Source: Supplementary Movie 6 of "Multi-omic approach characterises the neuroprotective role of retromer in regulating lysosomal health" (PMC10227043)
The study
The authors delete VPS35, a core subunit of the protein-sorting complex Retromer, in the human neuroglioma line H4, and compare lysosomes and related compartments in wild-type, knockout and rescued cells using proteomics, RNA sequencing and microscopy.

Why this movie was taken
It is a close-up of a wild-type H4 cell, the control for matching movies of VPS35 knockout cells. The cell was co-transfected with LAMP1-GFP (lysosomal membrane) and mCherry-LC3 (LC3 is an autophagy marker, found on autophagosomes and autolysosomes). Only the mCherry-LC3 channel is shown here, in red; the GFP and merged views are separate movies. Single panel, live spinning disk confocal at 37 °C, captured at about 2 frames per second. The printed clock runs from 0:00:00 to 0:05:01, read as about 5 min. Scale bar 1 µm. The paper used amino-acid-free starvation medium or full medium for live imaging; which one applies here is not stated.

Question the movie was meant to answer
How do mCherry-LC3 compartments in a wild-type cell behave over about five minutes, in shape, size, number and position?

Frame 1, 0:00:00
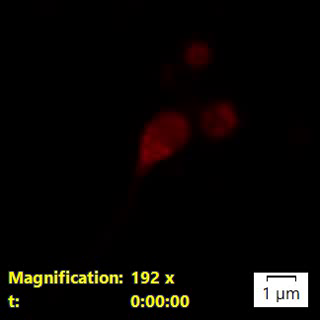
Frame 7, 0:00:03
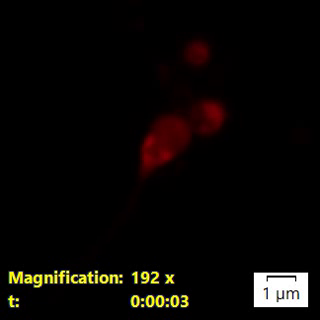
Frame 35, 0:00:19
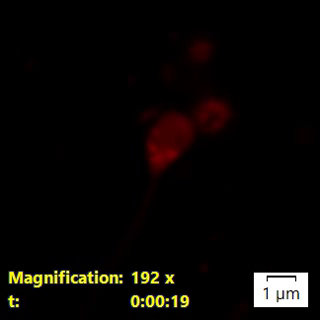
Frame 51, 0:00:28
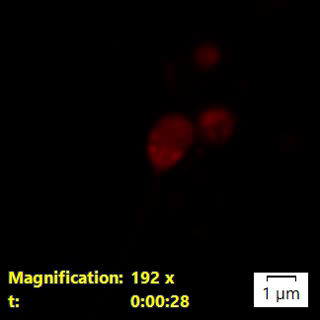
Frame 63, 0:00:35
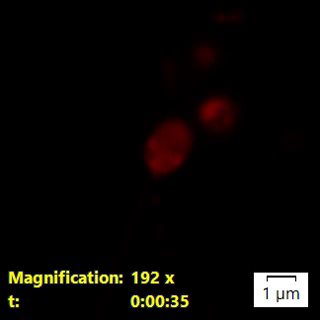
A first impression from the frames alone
One autolysosome keeps two unmixed domains through five minutes of violent reshaping. Seen: mCherry foci stay mostly at the tubule end (spreading around the rim only near 2:54), while the rest stays smooth and even. The foci survive rounding (0:28–1:21), pinching and re-merging (2:09–2:41), stretching (3:19) and a change of pull axis (3:50). Earlier notes on the matching LAMP1-GFP movie place a compact LAMP1-rich body there. Inference: a taper or free luminal cargo should disperse when the outline rounds, so the patchy part is probably a separate physical unit. It could be packed internal membrane, docked small lysosomes, or a laterally segregated membrane patch.

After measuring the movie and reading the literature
One autolysosome stays patchy on one side
In one human cell, one recycling compartment kept a smooth lobe beside a patchier side holding a dense lump of lysosomal membrane through five minutes of reshaping, but whether anything separates the two was not tested.

First the limits. This is one organelle in one wild-type cell. Exchange between its parts was not tested and cannot be from this movie. My own claim that the LC3 spots follow the LAMP1 body failed its control and is withdrawn: the bare outline points to the body as often (92.6% of frames) as the spots do (94%), and beats them in most frames.

What remains is a lasting asymmetry. An autolysosome putting out tubules is often drawn as one mixed sac. Here a smooth lobe, evenly filled with LC3 signal inside a LAMP1 ring, sits beside a patchier side. Texture is higher on the patchy side in 538 of 540 frames, although the regions were partly chosen in a way that favours this. The fairer test compares rims at equal depth: the rim on the body side is 2.8 times more textured, and higher in 94% of frames. The separately encoded merged movie agrees, in 91%. The exceptions matter. In the first 50 frames the opposite rim is equally textured. During the pinch the patchy side is brighter on average in only 20 of 40 frames.

The LAMP1 movie adds a compact bright body of roughly three quarters of a micrometre. Its outline overlaps from frame to frame throughout, with one weak link at frame 254. LC3 is about 1.3 times lobe level at its edge, but the two labels are uncorrelated pixel by pixel, and weak spots are not enriched near it.

The reader's 'foci survive' needs narrowing. The region lasts; the pattern within it is half lost within 5-9 seconds, faster than the lobe's faint pattern. 'Unmixed' holds for the arrangement only. The patch-to-lobe ratio drifts from about 1.36 to 1.20, from exchange, bleaching or focus.

I favour a membrane-rich unit, packed inside or docked outside, at about 60%. Its ring-like texture when it bulges out at frames 244-261 supports this. No dividing membrane is established. Mobile cargo held at the tubule end, and a patch in one membrane, remain open.

The paper shows this organelle in Fig. 7d but marks only tubules and carriers. The knockout close-up lacks the layout, so independent repeats are 0 of 1. LAMP1 vesicles inside Atg8 autolysosomes are already published (PMC4728360). What is left is duration through tubulation, in one case. Photobleaching or correlative electron tomography would decide.

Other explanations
1. Rim geometry, taper or noise as the whole cause: about 7%. Against: depth-matched opposite rim is 2.8x smoother and patchiness survives rounding; spots 1.5-1.7x the thick lobe. For: frames 1-50, and near-null direction tests.
2. Segregated patch in one limiting membrane: about 12%. For: no septum at 87 and 120. Against: the body is a filled lump that bulges out.
3. Mobile luminal cargo or aggregate kept at the tubule end by pulling: about 16%. For: patterns reshuffle in seconds; ratio drifts 1.36 to 1.20. Against, weakly: at 265-340 texture is nearer the body than the tubule in 71/73 frames, but the outline alone gives 73/73.
4. A second organelle overlapping by chance: about 5%. Against: it co-moves for five minutes.
Docked versus internal cannot be separated in one plane.

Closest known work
Nearest: PMC4728360 (opened, passages): Drosophila fat body Atg8/Lamp1 autolysosomes contain intraluminal Lamp1-GFP vesicles, with compartmentalised acidity. Same: LAMP1-positive units within an Atg8 compartment. Differs: fly, no tubulation, not followed over time in passages read. Left as new: one human organelle in which such a layout lasts through tubulation.
PMC11151102 (opened, passages): LC3 and LAMP1 on intraluminal vesicles, live SIM; drug-induced, fast-moving vesicles.
PMC5026700 (opened, passages): endolysosomes with internal membranes and lucent sub-domains, and tubules that retract; no LC3.
PMC6697732 (opened, passages): WHAMM/actin on autolysosome body and tubule base; a cytosolic scaffold.
PMC10002637, PMC9794774: abstract only, not opened.

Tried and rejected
Withdrawn from my first draft: 'foci follow the LAMP1 body rather than the tubule'; the outline alone and shuffled texture score as well. Also not supported: fixed individual foci, LC3-LAMP1 colocalisation, foci-count enrichment near the body. Artefacts rejected: repeated frames, saturation, rim geometry alone, compression of one file. One script failed part-way and was rerun.

